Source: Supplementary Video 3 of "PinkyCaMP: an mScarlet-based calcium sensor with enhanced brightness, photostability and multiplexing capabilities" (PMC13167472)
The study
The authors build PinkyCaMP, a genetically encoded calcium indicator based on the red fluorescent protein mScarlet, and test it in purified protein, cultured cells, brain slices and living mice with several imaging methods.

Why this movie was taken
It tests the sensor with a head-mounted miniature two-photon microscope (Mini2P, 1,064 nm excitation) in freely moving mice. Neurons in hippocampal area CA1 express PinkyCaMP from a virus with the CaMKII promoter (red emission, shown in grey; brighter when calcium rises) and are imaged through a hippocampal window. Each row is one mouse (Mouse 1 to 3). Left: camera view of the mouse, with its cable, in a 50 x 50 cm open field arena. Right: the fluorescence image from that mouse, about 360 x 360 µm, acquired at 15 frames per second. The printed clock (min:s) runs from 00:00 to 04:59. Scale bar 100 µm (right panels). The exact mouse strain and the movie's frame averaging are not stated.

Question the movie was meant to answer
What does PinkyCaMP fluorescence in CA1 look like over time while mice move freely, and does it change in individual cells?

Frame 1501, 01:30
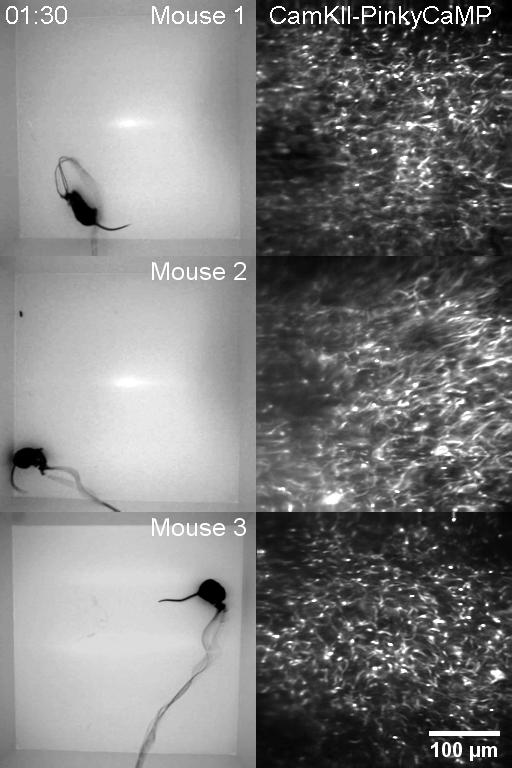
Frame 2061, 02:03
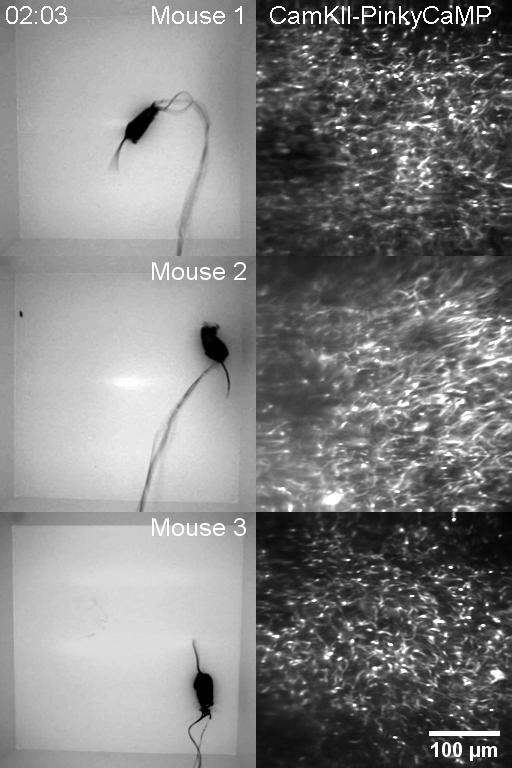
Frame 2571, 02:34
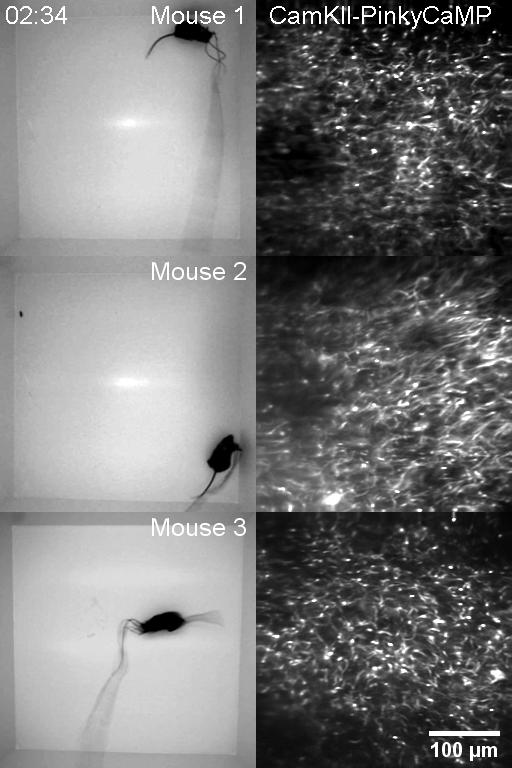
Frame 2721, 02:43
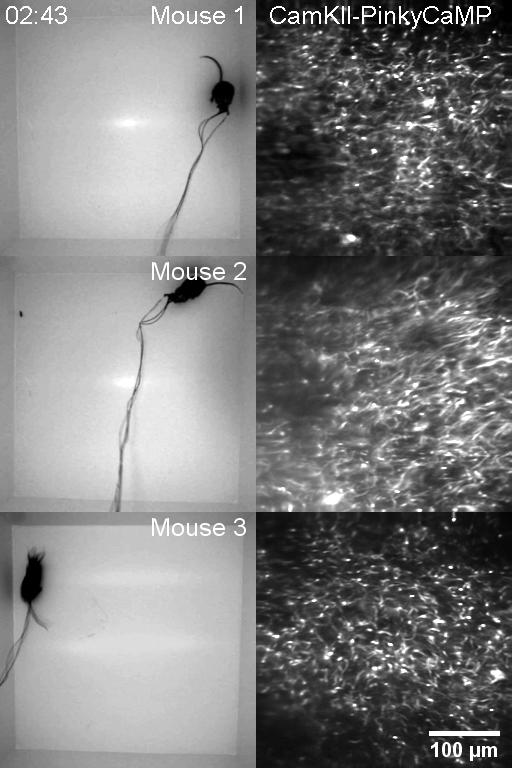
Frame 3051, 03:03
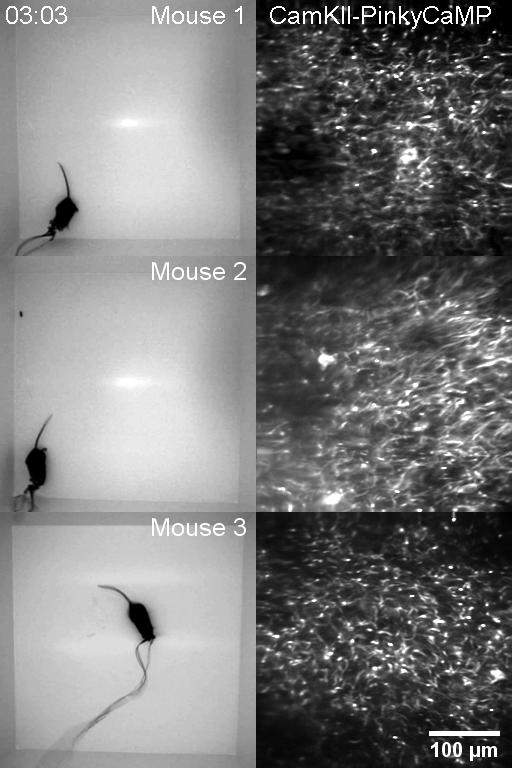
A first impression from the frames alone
The wall cell may be gated by direction: it lights when the mouse faces one way along the wall and is silent when it faces the other way. The notes treat this cell as wall-tuned but with unexplained missed visits. In the sampled frames, the head (where the cable attaches) points the same way along this wall when the cell is lit at 01:25, 02:51, 03:51, 03:59 and 04:07. On visits with the head pointing the opposite way (00:25, 02:25, 03:07, 03:10, 03:16) the cell is not visibly lit. Heading could therefore explain most of the misses. Two cases do not fit neatly: at 00:34 the mouse faces the preferred way near one end of the wall without a clear rise, and at 02:16 to 02:17 it faces the wall. Directional place firing is well known for CA1 on linear paths and is less expected in open fields, although running along a wall resembles a linear path. Direction gating is an inference from few passes.

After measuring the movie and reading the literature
Hippocampal wall cell brighter facing west, not gated
In 1 of 23 imaged regions in one mouse, a hippocampal cell lit up mainly along one wall and about four times more strongly on average when the mouse faced one way along it, but it also fired in other directions (2 of 7 along-wall events faced the opposite way), and its early silent visits probably came before that part of the image showed the cell.

The cell beside the bright patch in Mouse 2 is real and is cell 21 of Extended Data Fig. 6. After 80 s it is brightest along the bottom ('south') wall of the arena.

Three tests the heading claim needs came out weak. Along the wall, 5 of 7 clear events began facing west and 2 facing east, no different from the time spent (p = 0.45). There are only three bouts each way (exact p = 0.05 one-sided, 0.10 two-sided). Allowing for the choice of this cell among 23 regions, p = 0.055. A test on raw, neuropil-corrected data could not be run.

Other measurements favour a difference in size. Mean signal is 42 facing west against 11 facing east. West exceeds east in all three speed classes, all five wall segments with both headings, and after dropping any west bout; the position-adjusted difference is matched by none of 384 shifts. Mid-wall time, however, was almost all west-facing.

'Gated' is wrong. Clear events start facing east at 146 and 153 s, larger ones while facing the wall at 137-143 s, and one away from this wall at 120 s. The reader's miss at 02:25 is 1.6 s before an east event.

Visits before 80 s probably test nothing. The cell shows no event there. Across 80 s, active time changed more than four-fold in 11 of 23 regions: all 10 on the left of the field, where this cell lies, and 1 of 13 elsewhere. I infer a focus or tilt change on that side; the left-right split was noticed after seeing the result, other split times also show some changed regions, Mouse 1 steps at a similar time, and a field forming at 85 s remains possible.

The best reading, about 45%, is a wall place field with graded heading modulation of response size; at about 35%, an undirected field sampled by few uneven passes. Neither cause is shown, and nothing here extends beyond this one cell.

The paper plots trace and position but, in what I read, analyses no heading; its supplements add nothing on this experiment. Nearest is PMC8936609, which calls CA1 directionality in open foraging strongly border driven; 46% of CA1 cells are heading-modulated in freely moving mice. So the idea that this is unusual in an open field is mistaken, and nothing new in kind remains. The other movie opened is listed as head-fixed.

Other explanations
1. Place field without heading tuning, few uneven passes (about 35%). For: 5 v 2 events, 3 v 3 bouts, corrected p 0.055, unmatched mid-wall dwell. Against: west > east in 5 of 5 x bins and 3 of 3 speed classes.
2. Real on/off gating (about 4%). Against: 2 east events, toward-wall and off-wall events.
3. Cable or head posture shifting focus with heading (about 8%). For: this cell lies in the left part of the field where regions change at 80 s. Against: none of 22 other regions shows a comparable positive effect (next 0.56 z v 1.62), though one, (61,33), runs strongly the other way (-1.16).
4. Egocentric wall-on-left tuning (about 5%). Against: north wall facing east mean 1.8 in 4.3 s; fires facing the wall and with the wall on the right at 120 s.
5. Neighbour bleed (about 3%). Against: own CaImAn outline; patch region correlates -0.14. But region (122,196) correlates 0.50 and (75,251) 0.35, and raw data are unavailable.
For the early silence: the field may have formed abruptly at 85 s, a biological change (about 20%). Against: the left-side clustering of changes.

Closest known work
Nearest: PMC8936609 (opened, passages): rats foraging freely in 2D; some place fields are directional and 'CA1 and CA2 directionality is strongly border driven'. Same: heading-modulated wall field in an open arena. Differs: rat, spikes, 800 CA1 fields, minimum 40 spikes. It contradicts 'less expected in open fields'.
PMC6536526 (opened, passages): freely moving mouse CA1, 46% of cells with significant head-direction modulation. Same species and area; electrophysiology.
PMC8970296 (opened, passages): MINI2P in mouse CA1, 122 of 254 cells place-modulated; no directional CA1 result in the passages read.
PMC9329099, PMC12040320: abstracts only.
Left as new: nothing in kind, only one further, weakly sampled example with a red sensor.

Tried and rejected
Automatic heading was wrong in several still periods (137-142, 184-186, 194-198, 225-227 s) and was corrected by eye for those and other key intervals before counting, not blind to the trace. Onset-rate test did not support heading tuning. Wall-on-one-side tuning not supported. Lateral shift at 80 s not found, but the movie looks reconstructed, so this cannot exclude a focus change. Mouse 1's image also steps, at 75-76 s, with no clear step in Mouse 3, so a shared processing or acquisition cause for the 80 s change is not excluded. Not runnable: raw fluorescence with neuropil subtraction, a longer session.

